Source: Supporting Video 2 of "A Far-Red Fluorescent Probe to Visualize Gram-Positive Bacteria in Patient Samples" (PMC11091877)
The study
The authors make Van-JF669, the antibiotic vancomycin joined to the far-red dye JF669, as a stain for the cell wall of Gram-positive bacteria. Vancomycin binds D-alanyl-D-alanine in lipid II and peptidoglycan. The dye can switch between a dark spirocyclic form and a fluorescent zwitterionic form.

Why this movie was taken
It is a preliminary test before single-molecule localization microscopy. Van-JF669 is filmed by total-internal reflection fluorescence (TIRF) microscopy, which excites only a thin layer next to the coverslip. One panel, one channel; red is presumably Van-JF669 signal. The text does not state the sample or concentration for this video; the related imaging used live Staphylococcus epidermidis with 0.1 nM probe, without fixation or special buffer. Frame interval, total time and scale are not given. Many frames in the file are repeats (about 446 distinct of 1783).

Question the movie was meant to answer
How does the fluorescence of the probe behave over time at the single-molecule level under TIRF?

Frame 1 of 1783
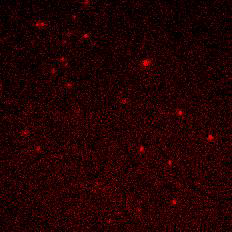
Van-JF669 carries two working parts. Its vancomycin half grips the D-alanyl-D-alanine end of lipid II and of uncrosslinked peptidoglycan stems, the building material of a Gram-positive wall, through hydrogen bonds that can form and break. Its JF669 half switches between a closed, dark spirocycle and an open, fluorescent zwitterion; in related dyes, polar surroundings or binding to a target favour the open form. A molecule therefore shows up only while it is open, unbleached and held within the thin layer excited by TIRF; freely diffusing probe moves too fast to form a sharp spot and adds only haze. The experiment asks whether single emitters turn on and off sparsely enough to be localized one by one.

At the start, the probe is already in that sparse state: roughly fifteen compact, well-separated spots stand above a dim background, so few molecules are emitting and held near the glass at this moment. Their brightness is uneven, and the strongest may hold several dyes, or one dye closer to the coverslip. No spots trace a ring or septum of a coccus, so this frame cannot tell whether the probe sits on wall or is stuck to glass. Blinking, unbinding and bleaching can be judged only from later frames.

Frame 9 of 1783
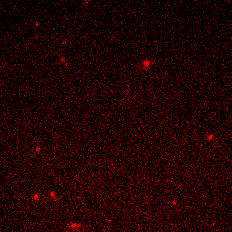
Individual Van-JF669 molecules are already turning over, some appearing as others vanish, within only a few frames. About half of the first emitters have gone dark, including several in the middle of the field, while new ones have lit up where there was only background: one bright spot near the lower left came on early and stayed on, and a second beside it and another closer to the lower edge followed. Bleaching alone would only remove spots, so the probe must also be arriving at the surface from solution, or opening from its dark spirocycle while already held there; these frames cannot separate the two.

A second group holds on: the brightest spot and a few dimmer ones stay in place throughout, so these dyes are immobilized, probably by wall or by adsorption to glass. One site near the upper left fades out and then lights again, which hints at blinking or rebinding, though a dip into noise is possible.

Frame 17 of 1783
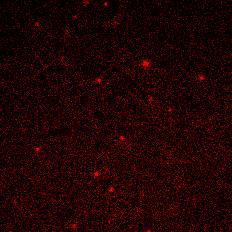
Van-JF669 now sorts into two groups by how long its molecules stay visible. Most emitters are short-lived: the bright pair near the lower left and the spot at the right go dark together within about three frames, and two clear replacements there, left of centre and at the lower right, are caught in only one sampled image. By the current frame, another set has lit up in the middle, the lower middle and the upper right.

These newcomers mostly do not reuse the sites just vacated. That leans towards probe landing briefly and leaving or bleaching, rather than the same dyes blinking repeatedly, although many held dyes each opening once would look alike. The number of emitters has not fallen, so gains roughly balance losses.

The second group persists: the brightest spot, two at the left and one at the top edge remain, as does the lower-edge spot, now dimmer. These are probably firmly held dyes, and the lower one may have lost one of several. No cell outline has emerged.

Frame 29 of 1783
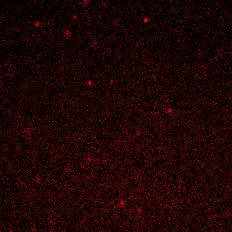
Van-JF669 has now lost its brightest long-lived emitter. It kept its strength through the first part of the interval and was gone three frames later, with no dim stage caught in between. Several dyes bleaching independently would more likely step down, so this drop leans towards one bright dye bleaching or closing into its spirocycle, or a whole cluster detaching. Holding on for many images was therefore not permanent.

Some molecules, or their sites, also return in place. The new bright emitter at the upper right lit, faded to near background and brightened again at the same spot, while one right of centre brightened, dimmed and recovered. That supports blinking of held dyes or repeated binding at preferred sites, alongside the one-time visits that still dominate lower down, where several emitters came and went.

The top-edge and upper-left emitters persist. Fewer spots are lit now, mainly because the lower half has emptied, but one sparse moment does not establish progressive bleaching.

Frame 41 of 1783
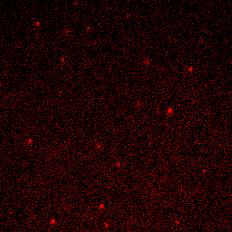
Van-JF669 keeps replenishing its pool of visible molecules. The lower half, nearly empty a moment ago, has refilled, and about fifteen emitters are lit, close to the starting number. The earlier sparse moment was therefore a chance lull, and bleaching is not yet outpacing probe arrival or reopening of dark dyes.

Reuse of sites is clearer too. The place that held the brightest dye at the start, dark since its loss, lights again at about half the old strength from around frame 37. So either that site still holds usable dye or it attracts new probe. The emitter right of centre held, faded almost to background, then recovered to become the brightest in the field. A site left of centre went dark, returned and went dark again, and one near the lower edge also returned briefly. Irreversible bleaching of a lone dye cannot be followed by recovery; the extra brightness right of centre may mean a second dye.

Other newcomers at the lower left and below centre lasted through most of the interval, so dwell times vary widely. The upper-left emitter persists, while the long-lived top-edge one has gone.

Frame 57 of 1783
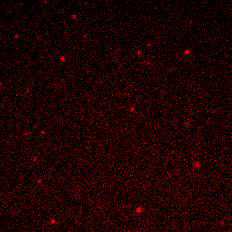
Van-JF669 passes through another lull and recovers, fitting a steady state in which molecules become visible about as often as they are lost. Midway only about half a dozen clear emitters remained, yet the one at the lower left stayed bright, so the glass was still lit and in focus and the lull probably reflects chance in a small population. About a dozen are now lit, several at new sites.

Dwell times stay broad. The brightest emitter right of centre was gone within about three frames, whereas the one below centre lasted about half the interval and the lower-left one throughout. The long-lived upper-left emitter faded and vanished, leaving open whether it bleached, closed or detached.

Some sites recur: one in the upper left has lit again, and one near the top lit, disappeared and returned, consistent with blinking or rebinding. Three emitters briefly gathered below centre, but most soon went dark, too little to indicate a cell wall.

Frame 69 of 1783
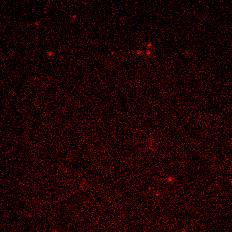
Van-JF669 drops through its deepest lull so far and only partly recovers. Most of the dozen or so emitters dim or vanish within a few frames, and soon just one, in the upper left, stands out clearly. That dye shines as strongly as before, and the diffuse background falls by only about three per cent, so light and focus were largely kept. A lull this deep is still within reach of chance when roughly ten independent molecules come and go.

Recovery mixes fresh visits with returns. Two bright emitters appear at new places right of centre; the upper one is gone by the next sampled image, while the lower one stays. A previously bright upper-left site relights briefly, and two neighbouring sites at the upper right of centre return, joined by a third. Repeated activity within this small patch fits reopening dyes or rebinding at favoured sites, perhaps wall material or sticky glass, but three points do not define a coccus.

About eight to ten emitters are now lit, too few images to call progressive bleaching.

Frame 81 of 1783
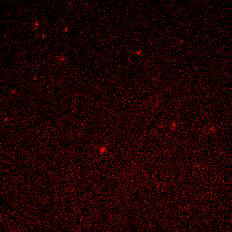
Van-JF669 now shows its two behaviours in different places. In the upper left, molecules keep appearing at the same few sites: one emitter is visible for most of the interval and brightens, while a neighbour lights strongly, vanishes and returns. A third nearby site lights and stays on, and one below it lights, goes dark and relights. Of the upper trio, only the left member is lit again, after fading out. Dyes reopening from the dark spirocycle or probe rebinding at favoured spots would both explain this.

Lower down, the brightest molecules mostly make single visits, each visible in one sampled image and then replaced elsewhere, which fits brief contact with the glass. One elongated smear there may be a molecule moving during the exposure, or two close neighbours.

About eleven emitters are lit, so the deep lull was reversible. But about nine on average are seen over this interval, against about fourteen in the first forty frames, so the pool held at the glass may be starting to shrink through bleaching or release. The clustered upper-left sites could be wall material or a sticky patch, but they outline no coccus.

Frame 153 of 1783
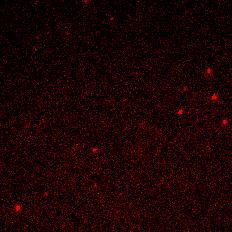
Van-JF669 molecules keep exchanging, but fewer are held at once: about eight on average through this interval, against about fourteen in the first forty frames. Individual emitters are nearly as bright as before, so the loss is mainly of visible molecules, fitting bleaching or release of an initial held pool that fresh probe only partly replaces.

Site reuse continues. Close to the fading upper-centre emitter, a much brighter one lights around frame 94, at the place that held the brightest dye at the start. It vanishes, then relights more dimly around frames 106 to 118. In the upper left, the earlier group thins out, yet two of its sites glow again, faintly, around frames 112 to 124. Reopening of held dye or rebinding would explain both.

Dwell times remain broad. An emitter near the top brightens, holds for tens of frames and is now almost gone, while the lower-left one persists and has become the brightest. The right side then gains four strong emitters at new positions, probably fresh binding or dark dyes opening. Judged by the blur width of a single spot, they spread wider than one coccus, so they do not outline a cell. About ten emitters are lit, still well separated enough to localize.

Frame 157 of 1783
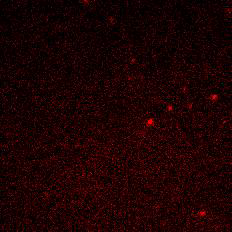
Van-JF669 replaces much of its visible population within about three frames, so many of these molecules emit only briefly. Of the four strong emitters on the right, one stays lit; two have gone and the one nearest the edge is barely above background. The lower-left emitter, just now the brightest, has also vanished with no dim stage caught, which fits one dye bleaching, closing or detaching better than several failing independently.

New molecules light up at the same time: a very bright one right of centre, a weaker one up and to its right, and one at the lower right. The weaker newcomer sits close to a lost emitter, but across the field new emitters appear beside lost ones no more often than chance, so separate binding is likelier than a hop along the surface. With model wall peptides, vancomycin binds at only micromolar affinity, about 1.3 to 3.4 micromolar [PMC5482315], so brief wall contact is plausible, as is brief sticking to glass. About ten emitters remain, several dim, so over this short step gains balance losses.

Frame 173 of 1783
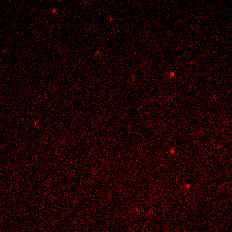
Van-JF669 shows single-site recovery most clearly here in the long-lived right-hand emitter. It fades to about half strength or less over roughly six frames, becomes the brightest in the field, holds for a few frames more, then nearly vanishes. Recovery excludes permanent bleaching of a lone dye. A held dye reopening from its spirocycle, rebinding at the same spot, or movement through the thin excited layer would each fit. A lower-left site also lights, disappears and returns.

That fade falls within a field-wide lull, when only four or five weak emitters remain. One to its upper left keeps its strength, which argues against a simple loss of excitation but does not exclude a small focus change.

Other molecules turn over quickly: the bright emitter right of centre is gone by the next sampled image, and two strong ones along the lower part of the field are each seen in a single one. The upper-centre dye persists, dimly. About eight are now lit, mostly at new places, so the pool is refilling. They trace no cell.

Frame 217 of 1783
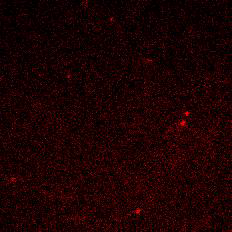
Van-JF669 keeps turning over, and its visible population now runs at a lower level: about four to ten emitters, seven on average, against about fourteen in the first forty frames. Replacement continues, so bleaching has not stopped the process, but slow loss of usable dye or sticky sites is probably lowering the count.

Site reuse is striking just above centre. The place that held the brightest dye at the start flickers faintly from around frame 184, becomes one of the brightest spots at frames 202 to 205, and fades again by 211. After many dark images there, a held dye reopening or fresh probe landing at a favoured spot is far likelier than a new chance position. A faint lower-left site also stays lit on and off.

Dwell times still differ. Two bright upper emitters hold to about frame 181 and are gone by 184, whereas a newcomer at the upper left stays for about twenty frames before it fades out. The emitter near the top dims almost to background, recovers and then holds, or dips near the noise.

On the right, one molecule lights and stays, then a brighter neighbour joins it a couple of spot widths away; chance landings would look the same, and nothing outlines a wall.

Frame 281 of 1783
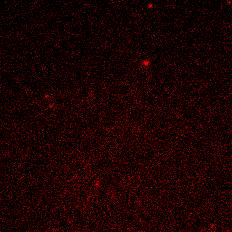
Van-JF669 keeps refilling the surface after each lull, and the most active site shows itself again. Just above centre, at the place that held the brightest dye at the start, an emitter becomes bright around frames 247 to 259, goes dark for most of the next twenty frames while other molecules are clearly lit, then returns. Its loss alone makes a focus or illumination change unlikely; a held dye closing to its spirocycle and reopening, or fresh probe binding there, would both fit. Repeated use over more than two hundred frames points to something fixed at this spot, such as a dye reservoir or a sticky patch.

Most molecules still make single visits. The right-hand pair soon goes dark, with one emitter lit nearby but off both sites, weakening my suggestion that they marked one coccus. Two bright molecules near the lower edge also vanish.

The field then falls to three or four weak emitters and rises to about nine or more. Three of those, at the top edge, at the left and below centre, remain lit, the last two dimmer. About seven are now visible, fitting the lower level without showing further depletion.

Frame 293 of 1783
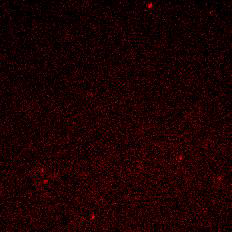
Van-JF669 keeps exchanging at the lower level, and the top-edge emitter now shows single-site recovery. It is lit, fades almost to background while three others shine strongly on the right, then returns at the same place and brightens. A field-wide loss of light is therefore unlikely; a held dye closing and reopening, or fresh probe binding there, fits better than bleaching of a lone dye.

On the right, bright emitters appear one after another at three nearby positions, about two to three spot widths apart; the last holds its place while dimming. This could be one loosely stuck molecule hopping along the surface, but new emitters appear beside lost ones no more often than chance across the field, so separate molecules landing or opening in turn is the simpler reading. No cell outline emerges.

Elsewhere visits are brief. The returning emitter above centre is gone within about three frames, and one of a new pair near the lower edge vanishes while its partner persists, dimmer. About six remain visible, so replacement continues without a clear further decline.

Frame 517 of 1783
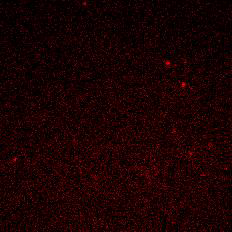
Van-JF669 molecules have turned over almost completely: the emitters lit at the start have gone, yet new ones keep appearing. The count swings between about one and fourteen and averages nearly six, a little below the seven just before, so the held pool is still slowly shrinking. The few molecules left at low points are still bright, so the shortage is of visible molecules rather than of light per dye.

Most visits last only a few frames, but a minority of dyes hold on. One right of centre glows dimly in most images from about frame 346 to 421, dipping out and returning. One near the upper right edge lasts about 25 frames, a bright one near the lower edge about 30, and a dim left-edge one, still lit now, comes and goes from about frame 466. Such intermittent holds fit a fixed dye that closes and reopens, or quick rebinding at one spot.

Now two bright dyes at the upper right stand out, with dimmer emitters at the left and top edges and several faint candidates on the right. They are isolated enough to localize and trace no cell wall.

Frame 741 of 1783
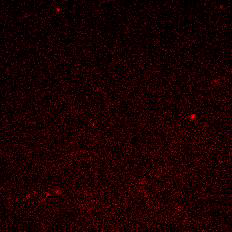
Van-JF669 molecules keep appearing and vanishing, and the population thins further: about four on average, swinging between one and nine, against nearly six over the preceding stretch. A single rebound to about seven, mostly across the middle, does not reverse that. The emitters are about as bright as before, so fewer molecules are open and held, probably through bleaching or fewer free binding spots.

Most visits are short compared with the wider gaps between views, though held dyes opening briefly would look alike. Longer holds stand out against them. One upper-right emitter, at times almost alone, stays lit in nearly every image from about frame 664 to 712, so here one dye, or rapid exchange at one spot, persists for about fifty frames. Others in the middle and left of centre last about 25 to 35 frames. The place that held the brightest dye at the start lights again around frames 613 and 664.

Two bright dyes and several dim ones are lit now. The dim row at the lower left could be several dyes, or one moving along the surface during the exposure; it is too weak to read as wall.

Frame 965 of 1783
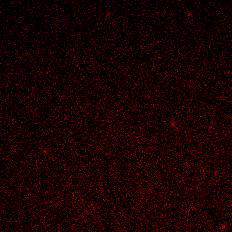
Van-JF669 still replenishes its visible molecules late in the movie: low points with one or two weak emitters are each followed by about seven or eight, many of them bright. The average, nearly five, has stopped falling, so the surface pool is no longer clearly running down. Probably fresh probe keeps landing, or held dark dyes keep opening, fast enough to offset bleaching and release.

Most emitters are new at each view, but some places are used repeatedly. An upper-left site that was already lit in the first frames lights again several times between about frames 841 and 928. An emitter below centre is lit around 877 to 883, goes dark for about twenty frames, then holds from 904 to 937. One near the lower edge lights in three separate bouts. Reopening of fixed dyes or rebinding at favoured spots would explain this; chance landings would rarely stack so closely.

The six or so emitters lit now are all dim, but over the sparse images generally, molecules shine as strongly as in full ones. The lulls therefore reflect few visible molecules rather than lost light or focus. Scattered positions still show no cell wall.

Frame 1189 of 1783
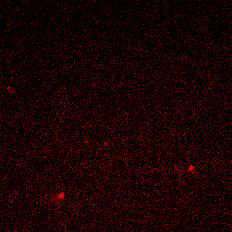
Van-JF669 molecules continue to make brief, scattered visits, and the surface passes through a longer sparse stretch, averaging about four emitters, before partly refilling. The half dozen dim emitters give way to a few weak ones, then to a single strong dye at the right with little else, then to another strong dye lower down. Two clear emitters follow, then about seven, mostly moderate; now two bright ones and two or three weaker ones remain.

The lone dyes at the low points shine as strongly as any now, so excitation and focus were adequate there. The lulls are a real shortage of open, held molecules.

Returns to a site do occur. The upper-left place already lit in the first frames lights again at about frames 1009, 1045, 1054 and 1087, dark in between. Near the centre, one emitter lights strongly around frame 1129 and then flickers on and off at the same spot for some sixty frames. A fixed dye closing and reopening, or repeated binding at one favoured spot, fits both, and the two remain inseparable. Replacement persists, and the isolated positions trace no cell.

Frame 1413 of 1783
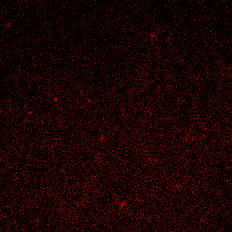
Van-JF669 still renews its visible molecules, so the surface has not run out of usable dye or binding sites. The two bright emitters vanish, four or five and then about three appear at mostly new places, and after a dim moment the population rebuilds to about six and then eight, many of them strong. The average, about five, shows no further fall.

Several dyes hold on through this turnover. The flickering emitter near the centre continues to about frame 1240. One at the left is lit in most images from about 1318 to 1372, and a bright one at the upper right from about 1363 to 1408, dimming and recovering on the way. These dwell times of about fifty frames or more stand far above the usual few, fitting firmly held dye with short dark spells, or rapid rebinding at one spot. A bright dye with two dimmer neighbours, all within a few spot widths, also appears below centre, then goes dark. A cell or an aggregate briefly touching the glass could carry several probes, but so could chance landings, and the trio draws no wall.

About seven emitters remain, all fairly weak. In sparse images generally, molecules are as bright as in full ones, so few visible molecules, rather than lost light, explain most lulls.

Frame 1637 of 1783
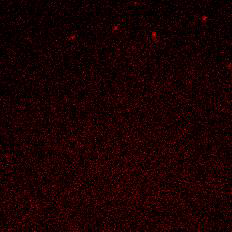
Van-JF669 molecules are still renewing late in the movie, and one site near the upper-right corner gives the longest on-and-off sequence. An emitter lights there around frame 1462 and then flickers at the same place for nearly 180 frames, lit in most images, with dark spells of up to about twenty frames, and is still lit now. Other molecules shine during its dark spells, so a shared loss of light or focus cannot explain them, and a lone bleached dye would not return. A held dye closing into its spirocycle and reopening, or fresh probe landing repeatedly at a favoured spot, fits. A bright emitter near the lower right behaves similarly for a shorter time, lit around 1426 to 1444 and again around 1501 to 1513. A third, nearer the top centre, sits almost where one was lit at the start of this interval, a possible return.

The other molecules mostly visit once. One strong emitter nearly alone gives way to about six or seven, a dim few, then two sets of about seven at largely different positions. About six remain, all in the upper part; the emptied lower half is probably chance, as molecules were lit there one sample earlier. The pool shows no sustained decline, and no wall is outlined.

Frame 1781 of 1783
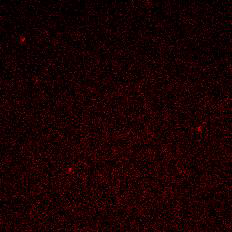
Van-JF669 molecules still replace one another to the end of the movie, though fewer are visible than in the recent fuller moments. The upper group, including the dye that had returned near the corner, is gone by the next sample. About four emitters follow at new places, then two or three, then four; one brief rise to about seven includes a bright dye near the centre, and three clear emitters remain.

Near the lower-right corner, molecules light at different positions a few spot widths apart over three successive samples, the strongest in the second. Separate landings, dark dyes opening in turn or one loosely held molecule hopping would all fit. A dim upper-left site seems to go dark and return, close to noise.

Compared with about fifteen emitters at the start, the later population is smaller but kept alive by fresh binding or reopening. Van-JF669 thus gives sparse, intermittent single spots suited to localization, but this movie cannot separate dye switching from binding, nor show cell wall as the target.

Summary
Van-JF669 joins vancomycin, which reversibly binds D-alanyl-D-alanine in Gram-positive wall material, to a dye that opens into a fluorescent zwitterion or closes into a dark spirocycle. Under TIRF a molecule forms a sharp spot only while it is open, unbleached and held near the coverslip. About fourteen emitters were visible over the first forty frames, falling to about nine by frame 69, seven by frame 217, and four to five after about frame 520, where the level stayed. Emitters kept nearly the same brightness, so visible molecules were lost rather than light. Only about a third of emitters early, and a quarter later, were still lit three frames on. A minority flickered at one place for tens of frames or more (frames 346–421, 664–712, 1462–1639). Two early sites lit again far more often than chance: the brightest starting dye's place until about frame 781, and an upper-left one until about 1342. Lulls were as deep as chance predicts for independent molecules, and emitters were no dimmer in them. Fresh binding, reopening of held dyes, or both must have offset bleaching, closing and release. Times are frame numbers because the interval is unknown.

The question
The movie answers this partly. Van-JF669 gives sparse, intermittent, mostly well-separated spots, and new ones keep appearing to the end, as localization requires (frames 1, 57, 173, 741, 1781). Abrupt losses (frames 29, 157) fit single dyes but do not prove them, since only every few frames were examined. Relighting of a site after a brief dark gap happens in about one case in twenty, several times more often than chance, so some dye truly blinks or rebinds there, but one-time visits dominate. This cannot separate spirocycle switching from unbinding and rebinding. Fluorination makes JF669 favour the open form more than its parent JF646 [PMC10603817], so closing alone need not explain most dark periods. On-times, photon yield and localization precision cannot be measured without the frame interval, scale and raw intensities. All visits added together, about 2,900, form no patch wider than a single spot, so the movie gives no evidence that most probe sits on cells; a few percent on cells could still be missed.

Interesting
First, the number of visible emitters falls to about a third, most steeply before frame 150, then levels off. An initially held pool may bleach while solution probe supplies the rest. I am sure of the fall, but unsure of the cause, as the background also dims by about a fifth. Varying laser power and probe concentration, or washing out free probe, would test it.

Second, brief visits coexist with long flickering holds and a few much-used sites, right through the movie. This could reflect weak and firm binding, trapped dye that reopens, or sticky glass. Vancomycin's one-to-three-micromolar affinity for wall peptides [PMC5482315] would favour brief visits. I am confident that dwell times vary and that some sites recur, but not that two binding states exist. Dwell-time distributions on clean glass, on cells, and with excess unlabelled vancomycin or D-Ala-D-Ala peptide would test it.

Third, emitters sometimes light in turn at neighbouring positions (frames 293, 1781), suggesting hopping. Over the whole movie, however, new emitters appear beside lost ones no more often than chance, so separate landings are the simpler reading. My confidence is moderate, because quick hops could fall between the examined frames. Faster tracking, with a cell-membrane marker to locate bacteria, would settle it.

